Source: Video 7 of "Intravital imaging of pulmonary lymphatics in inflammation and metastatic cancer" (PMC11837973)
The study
The authors hold part of the lung still under a small suction window in living, anaesthetised, ventilated mice, and film the collecting lymphatics that run beside pulmonary veins, to study lymph flow and leukocyte traffic.

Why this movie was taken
It is part of the tests of chemokine signalling. It compares Ccr7+/+ (wild-type) and Ccr7-/- (knockout) mice, both carrying Rosa26 mTmG and both given bacterial LPS into the airways 1 day earlier to inflame the lungs. Red is a fluorescent protein on all cell membranes, so it is not specific to lymphatics or leukocytes. The movie opens with the wild-type and ends with the knockout, each named at left; a white circle in the knockout part marks a lymphatic valve. Images are 2D scans, not projections. Scale bar 50 µm; it is drawn at a different length in the two parts, so magnification differs. The printed clock reads 0:00:00 in the first frame and 0:01:47 in the last; whether it restarts between mice is not known.

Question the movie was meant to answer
Does loss of Ccr7 affect leukocyte traffic through lung lymphatics after LPS, and if so how?

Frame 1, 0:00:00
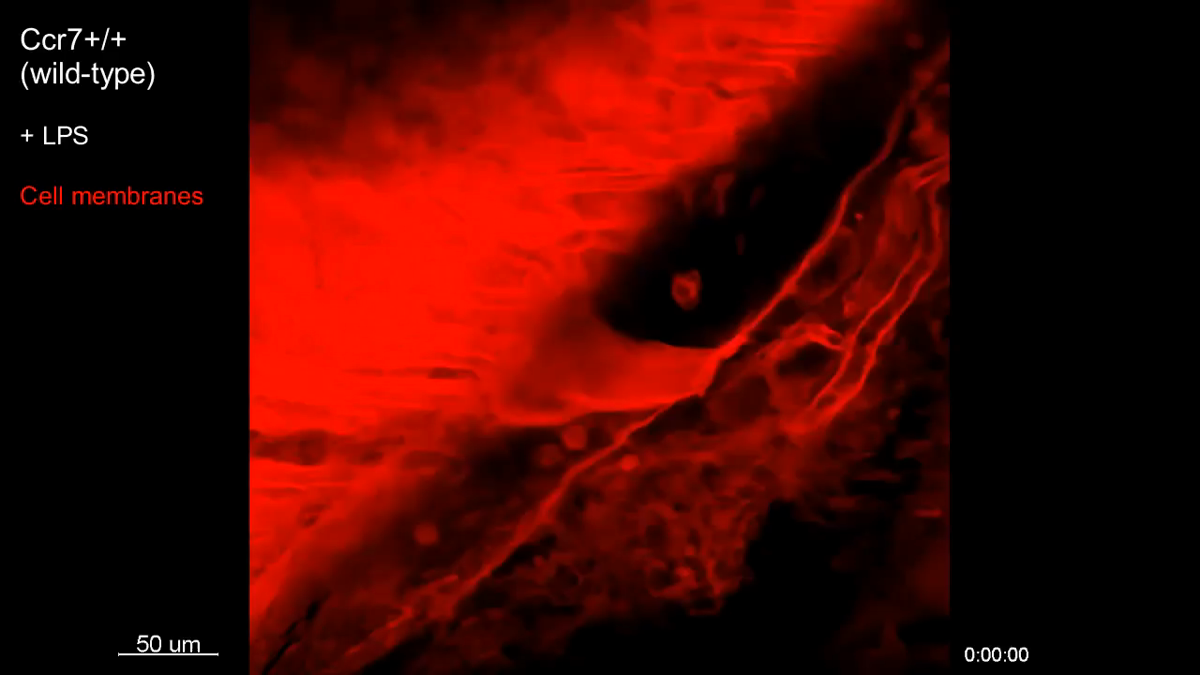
This is a collecting lymphatic in an inflamed wild-type lung, carrying leukocytes one day after LPS. Its lumen runs diagonally as a dark channel, because lymph has no membranes to label, and thin endothelium bounds it on the side facing the connective tissue. The intensely labelled, streaked tissue on the other side is probably the wall of the pulmonary vein, whose cardiac muscle sleeve in mice is rich in membrane. A curved sheet crossing the lumen is probably a valve leaflet. Such valves normally open to forward lymph and close against backflow, and in lung, breathing is thought to help drive the flow.

LPS recruits and activates leukocytes. From other work, lymphatic endothelium presents CCL21, which guides CCR7-bearing dendritic cells and T cells into lymphatics toward draining nodes. The knockout tests how much of this traffic needs CCR7, as opposed to other entry routes.

Here, one rounded cell about 15 µm across lies free in the lumen on one side of the presumed leaflet, and a few smaller ones lie on the other, some near the wall. They are probably leukocytes, but the membrane label cannot identify their type. One still frame cannot show whether they are flowing or adherent, or which way lymph runs.

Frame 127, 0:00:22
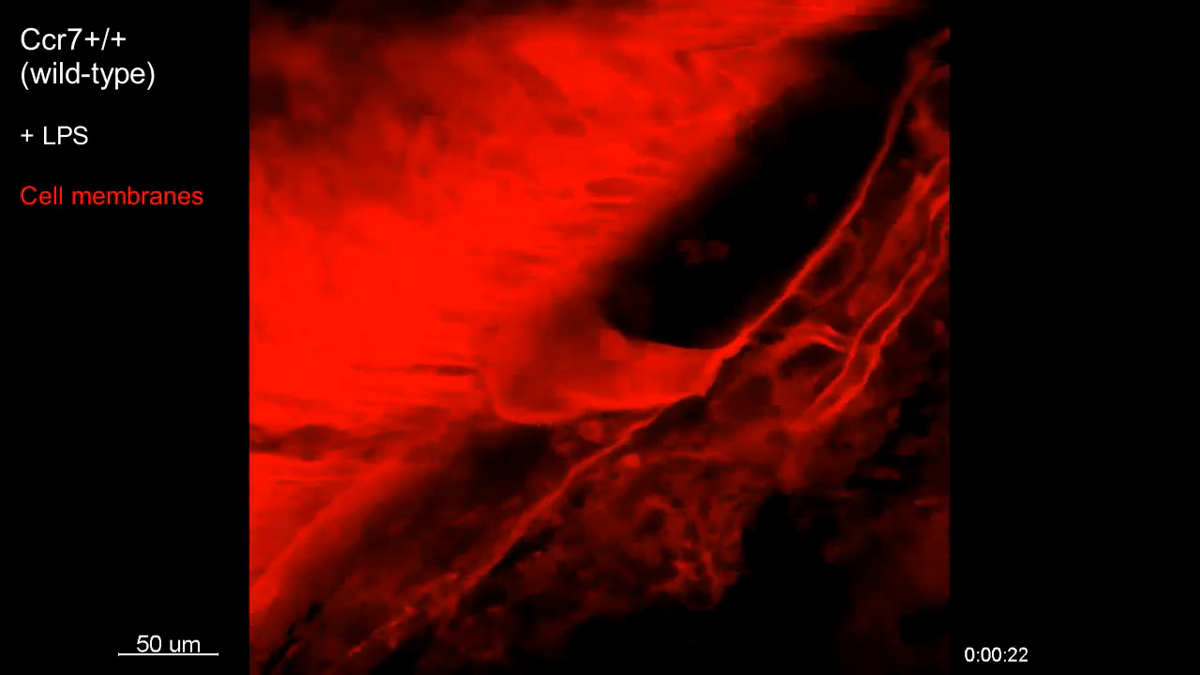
Lymph is carrying leukocytes along this wild-type collector in one direction. On the far side of the presumed leaflet, one rounded cell travels steadily away from it and leaves the field by about 14 s, averaging roughly 12 µm/s. Crawling leukocytes manage only micrometres per minute, so this cell is carried by lymph. On the near side, at least two cells sweep toward the leaflet between about 9 and 15 s at a similar or higher speed, which confirms the direction.

Not every leukocyte is swept along. Two rounded cells sit in the narrow corner of the lumen where the leaflet meets the endothelium, and they wobble with the tissue but keep their places for the whole interval. They may be adherent or held in slow lymph; in other LPS-inflamed lungs from this study, leukocytes do adhere to lymphatic endothelium. A third fixed cell nearby lies outside the endothelium and is not part of this traffic.

The leaflet keeps its shape and position, so any opening lies outside this optical plane, and I see no cell crossing it. By 22 s, fresh faint cells occupy the lumen, so supply continues. The tissue shifts slightly in bands, probably from breathing during each scan.

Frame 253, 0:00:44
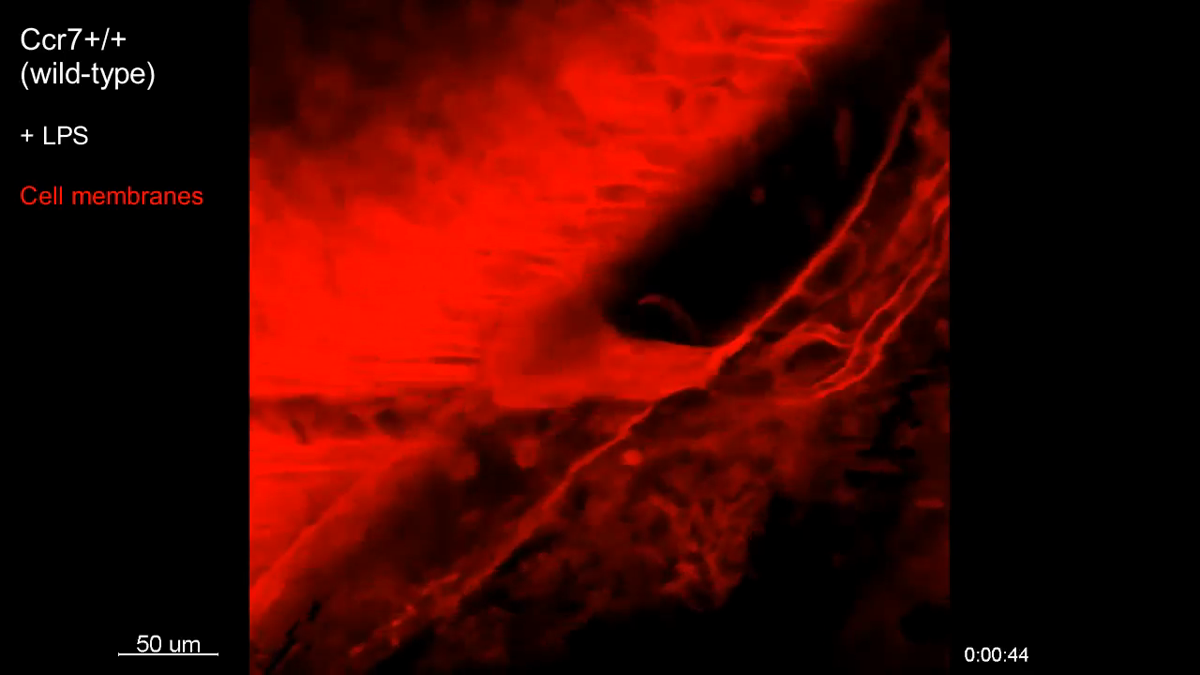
Lymph keeps carrying leukocytes forward through this wild-type collector, but at uneven speed. One rounded cell beyond the presumed leaflet can be followed from about 23 to 40 s. It starts at about 14 µm/s, slows to about 5 µm/s between 27 and 31 s, speeds up to about 16 µm/s until 35 s, and slows again before leaving. Between 25 and 40 s it covers about 135 µm. Such swings fit to-and-fro lymph movement added to steady forward flow, perhaps from breathing, although scans only every half second cannot show the true rhythm.

Several new cells appear just beyond the leaflet by 36 s, so leukocytes probably get past the valve outside this plane. At 44 s a thin, curved profile there is probably an elongated cell.

Upstream, the corner between leaflet and endothelium exchanges its occupants. The rounded cell that had held there is last seen about 29 to 30 s. From about 33 s a teardrop-shaped cell takes its place, its narrow tail reaching the endothelium, and it lingers until about 41 s before rounding up. That shape suggests a cell tethered to the wall while lymph pulls on its body, though adhesion itself was not measured. By 42 to 44 s more cells have gathered beside it.

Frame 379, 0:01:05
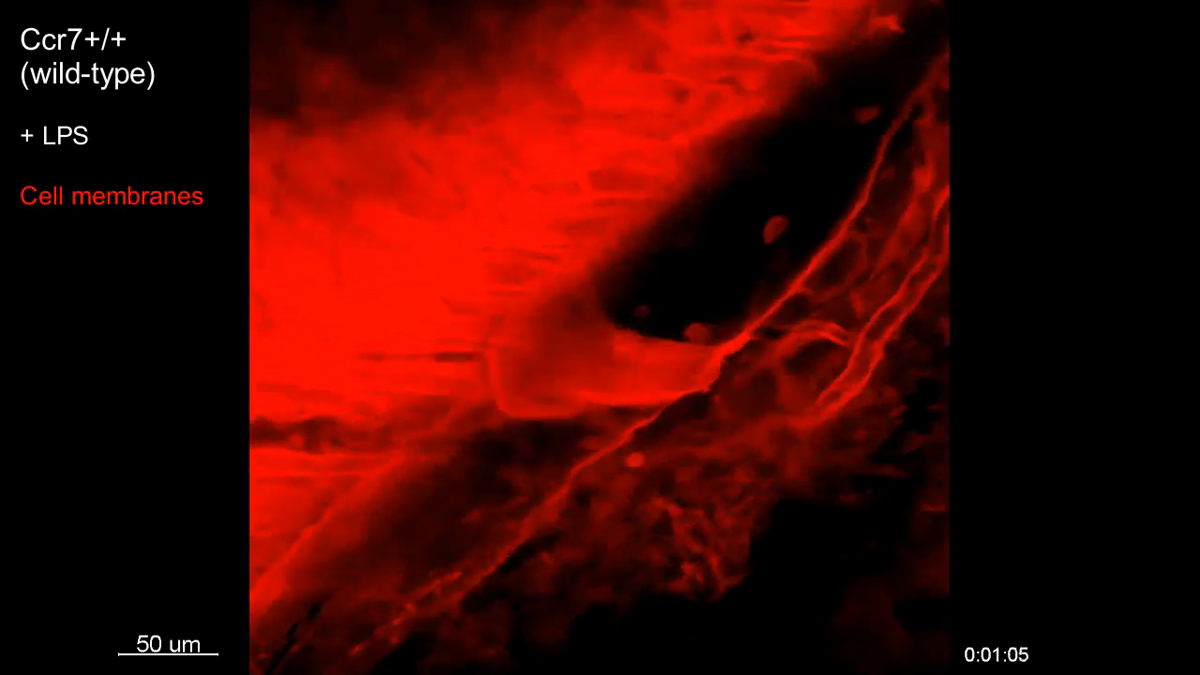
Lymph carries a larger batch of leukocytes through this wild-type collector, and one of them glides along the valve and stops. Cells gathered upstream of the presumed leaflet are gone by about 48 s, just as several appear beyond it. That fits passage through the valve outside this plane, though no cell is caught crossing. The thin, curved profile seen at 44 s drifts downstream for several seconds without losing its bend, so it is a real elongated cell.

From about 49 s a rounded cell moves along the downstream face of the leaflet, about 25 µm in 8 to 9 s, while free cells pass several times faster. It settles against the leaflet near the wall by about 58 s and stays there. Slow travel in contact with endothelium, then arrest, is what leukocyte rolling and adhesion look like, and rolling has been filmed in other LPS-inflamed lung lymphatics from this study. Slow lymph in the pocket could still contribute.

Free cells slow together around 58 to 62 s, then speed up together, so lymph rather than crawling sets their pace. Such slow phases tend to recur with the breathing distortion of the tissue, which sweeps the field about every 12 s because breaths and scans are slightly out of step. The apparent slow pulse is therefore probably a stroboscopic view of faster, breath-by-breath lymph movement.

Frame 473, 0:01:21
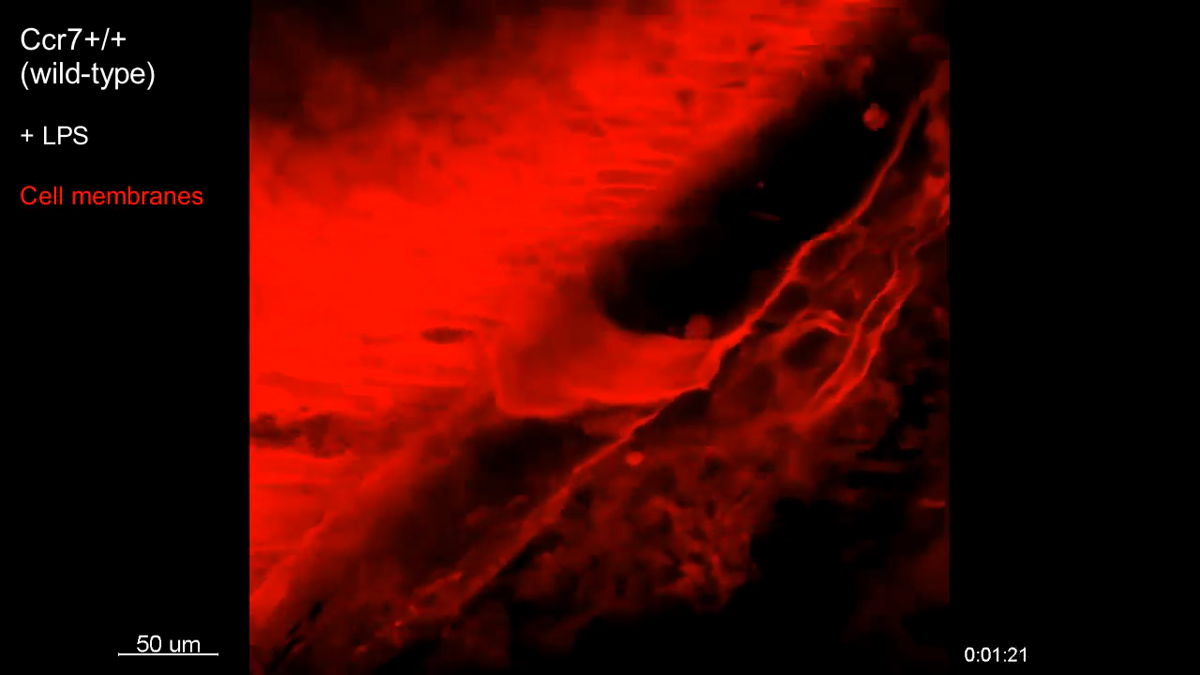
Lymph is still clearing leukocytes forward through this wild-type collector, while the cell that stopped near the valve stays behind. One free rounded cell covers about 50 µm in the 3 s after 1:05 and leaves by about 1:10. Behind it, two cells joined by a thin strand, or one long cell with two thick ends, emerge beyond the leaflet and travel as a unit. They move at about 14 µm/s until 1:10, then only about 6 µm/s from 1:11 to 1:15. This renewed slowing fits lymph that surges and slackens rather than crawling. The strand keeps the same curve over several seconds, so it joins the bodies rather than being a smear made by the scan, and it may be a contact between two leukocytes.

New cells keep appearing beyond the presumed leaflet until about 1:19. By 1:21 few free cells remain in the plane, so delivery is uneven.

The cell against the downstream face of the leaflet has now held its place for about 23 s, moving by only a few micrometres with the tissue. Coming after its slow glide, this favours adhesion over recirculation, though a stagnant pocket could also hold it. Whether CCR7 signalling contributes cannot be judged from the wild-type alone.

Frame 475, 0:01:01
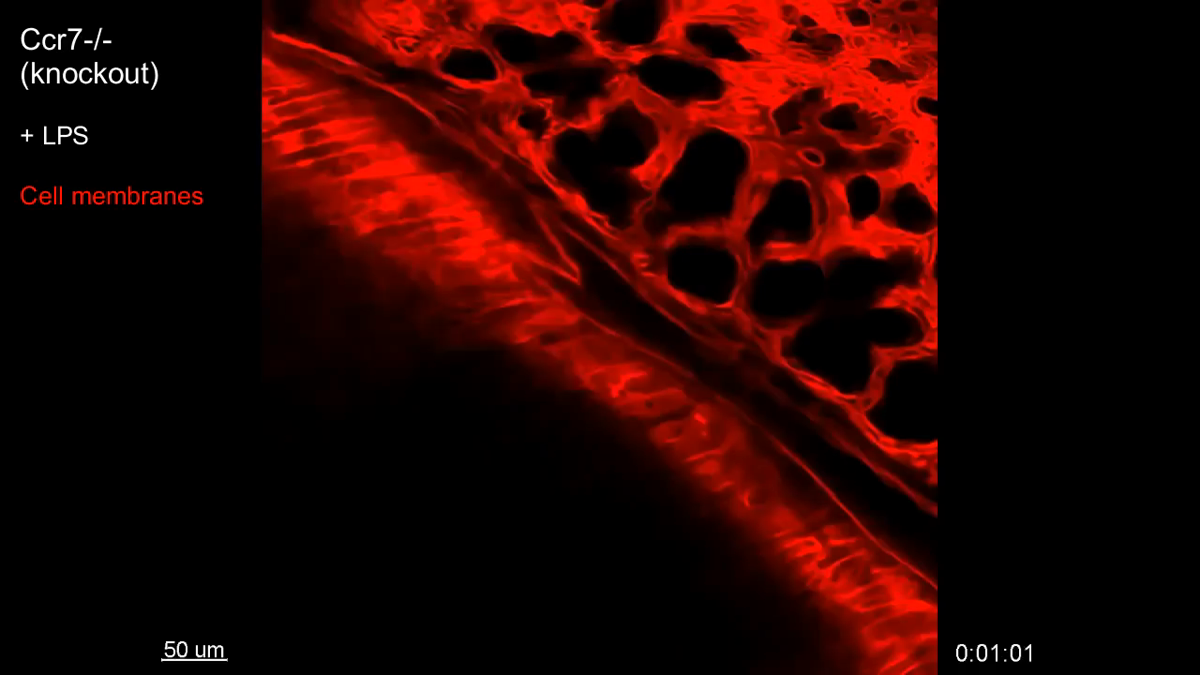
The film has moved to a Ccr7-/- lung, so the change of scene is not a response over time; its clock reads earlier than the last wild-type frame, so it does not run on continuously between mice. This knockout collector runs as a narrow, dark channel between air-filled alveoli and a wall of closely packed, crosswise cells. Those cells are probably the circumferential cardiac muscle of the pulmonary vein, which supports the earlier reading of the wild-type wall.

Two thin leaflets converge into a V inside the lumen, so this collector still has a valve. Its tip probably points downstream, and the leaflets appear to meet in this plane, as if closed or nearly so.

I see no clear rounded leukocytes in the lumen, unlike most wild-type frames. That would fit reduced CCR7-dependent entry, but wild-type delivery also had sparse moments, and this vessel is narrower. One frame cannot separate scarce cells from slow flow or a lull.

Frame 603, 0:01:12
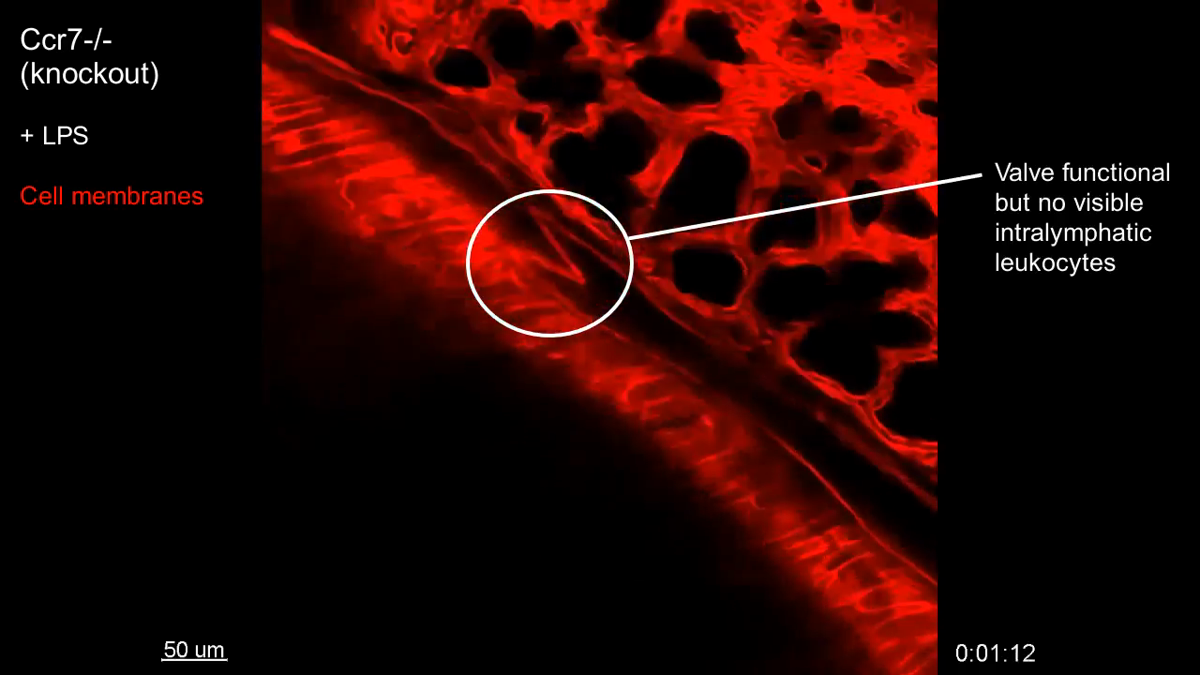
The Ccr7-/- collector keeps its valve and an open lumen, but no recognisable leukocyte passes in this plane across about 11 s. Over similar spans the wild-type lumen carried several rounded cells. A lull is not yet excluded, however: in another LPS-inflamed mouse of this study, given CCR7-blocking antibody, leukocytes came in clusters separated by an empty stretch of about 13 s. Reduced CCR7-dependent entry, probably of dendritic cells above all, is the favoured reading but needs a longer watch.

The movie's own label calls the valve functional. Its two leaflets bow apart around 1:07 to 1:08, lie nearly parallel at about 1:09, and form a V again from about 1:10. This happens as a band of tissue distortion passes the valve, bending the vein wall and flattening alveoli. Scans two apart resemble each other more than consecutive scans do, so the tissue repeats its movement about every half second, probably with each breath. The slow sequence is thus probably pieced together from slightly different moments of many breaths. The widening of the lymphatic at about 1:07 is more likely distortion than filling. The leaflets are pliable and move with breathing, but without cells as tracers lymph flow cannot be measured.

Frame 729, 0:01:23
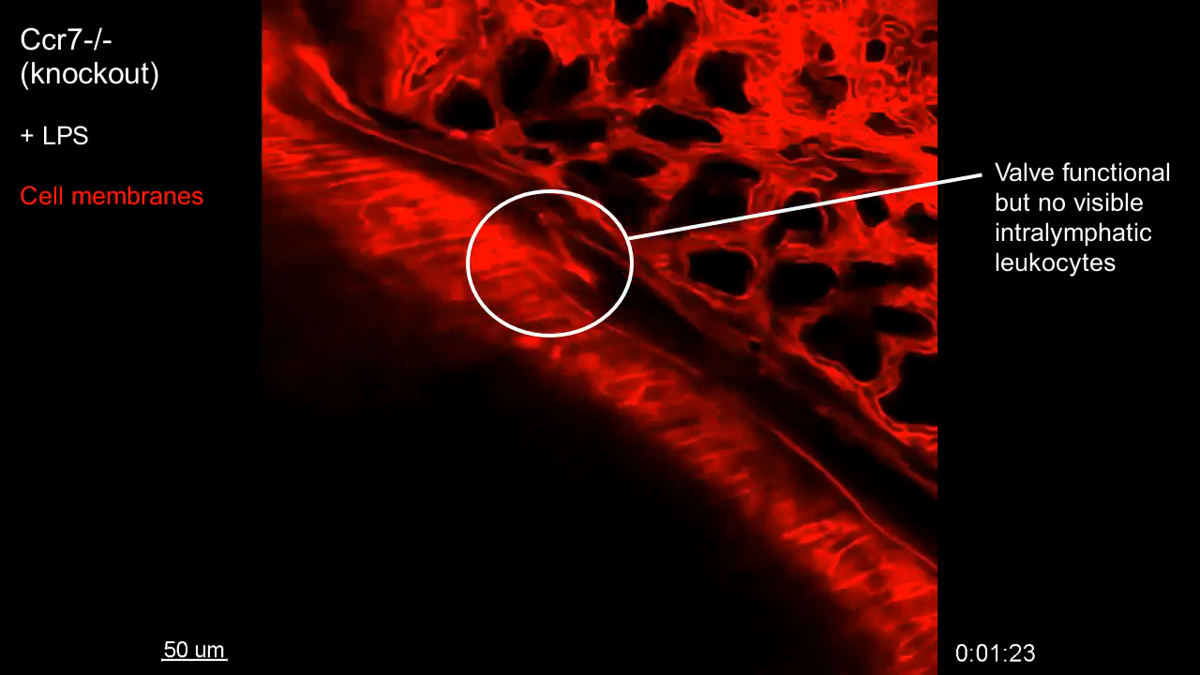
The Ccr7-/- collector still carries no recognisable leukocyte in this plane, so the gap now spans about 22 s. The wild-type lumen rarely stayed empty for more than a few seconds, and the gap now exceeds the roughly 13 s lull between leukocyte clusters in this study's CCR7-antibody mouse. This further favours reduced leukocyte entry over a chance lull. A small ring beside the lumen keeps its place relative to the wall, so it is probably a vessel or cell in the surrounding tissue rather than a leukocyte in transit.

The valve leaflets stay thin and pliable, and they repeat the earlier sequence. They hold a V until about 1:19, bow apart around 1:20, lie nearly parallel at about 1:21 to 1:22, and are convergent again by 1:23. The sequence comes about 13 s after the previous one and again coincides with the distortion of the vein wall and alveoli passing the valve. Such close repetition ties leaflet position to the phase of breathing and argues against a spontaneous slow valve cycle. It cannot say how much is opening and closing under pressure and how much is bending of the whole vessel. The lumen stays open beside the leaflets, so a blocked vessel is a less likely reason for the missing cells, but lymph flow itself remains unmeasured.

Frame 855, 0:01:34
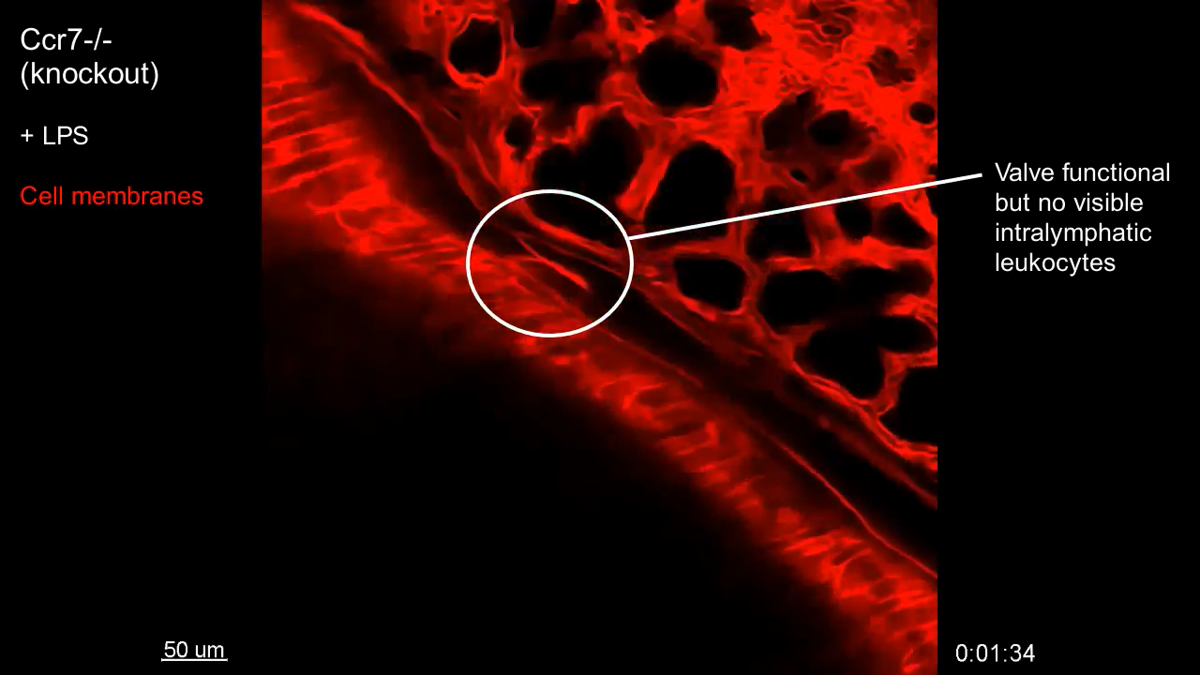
The Ccr7-/- collector still delivers no recognisable leukocyte to this plane, extending the gap to about 33 s. The wild-type collector carried several groups of cells in a comparable time, so a chance lull is now hard to sustain. Reduced CCR7-dependent entry remains the favoured reading, though one vessel per genotype cannot exclude slower lymph flow or local differences in supply.

The valve leaflets go through their sequence a third time. They stay convergent until about 1:32, bow apart at 1:33, and by 1:34 are slender, nearly parallel sheets. As before, the vein wall bends and the alveoli stretch in the same scans, and the event falls about 13 s after the last one. The scans are therefore sampling the same part of the breathing cycle again. Real movement within a breath is probably much faster than the second or two it seems to take here. Between these passes the leaflets differ from one scan to the next and match two scans later, about half a second apart, as the nearby walls do. Thin leaflets that move with every breath fit a working valve, but leaflet mobility is better supported than complete opening and closing, because whole-vessel bending could produce the same profiles.

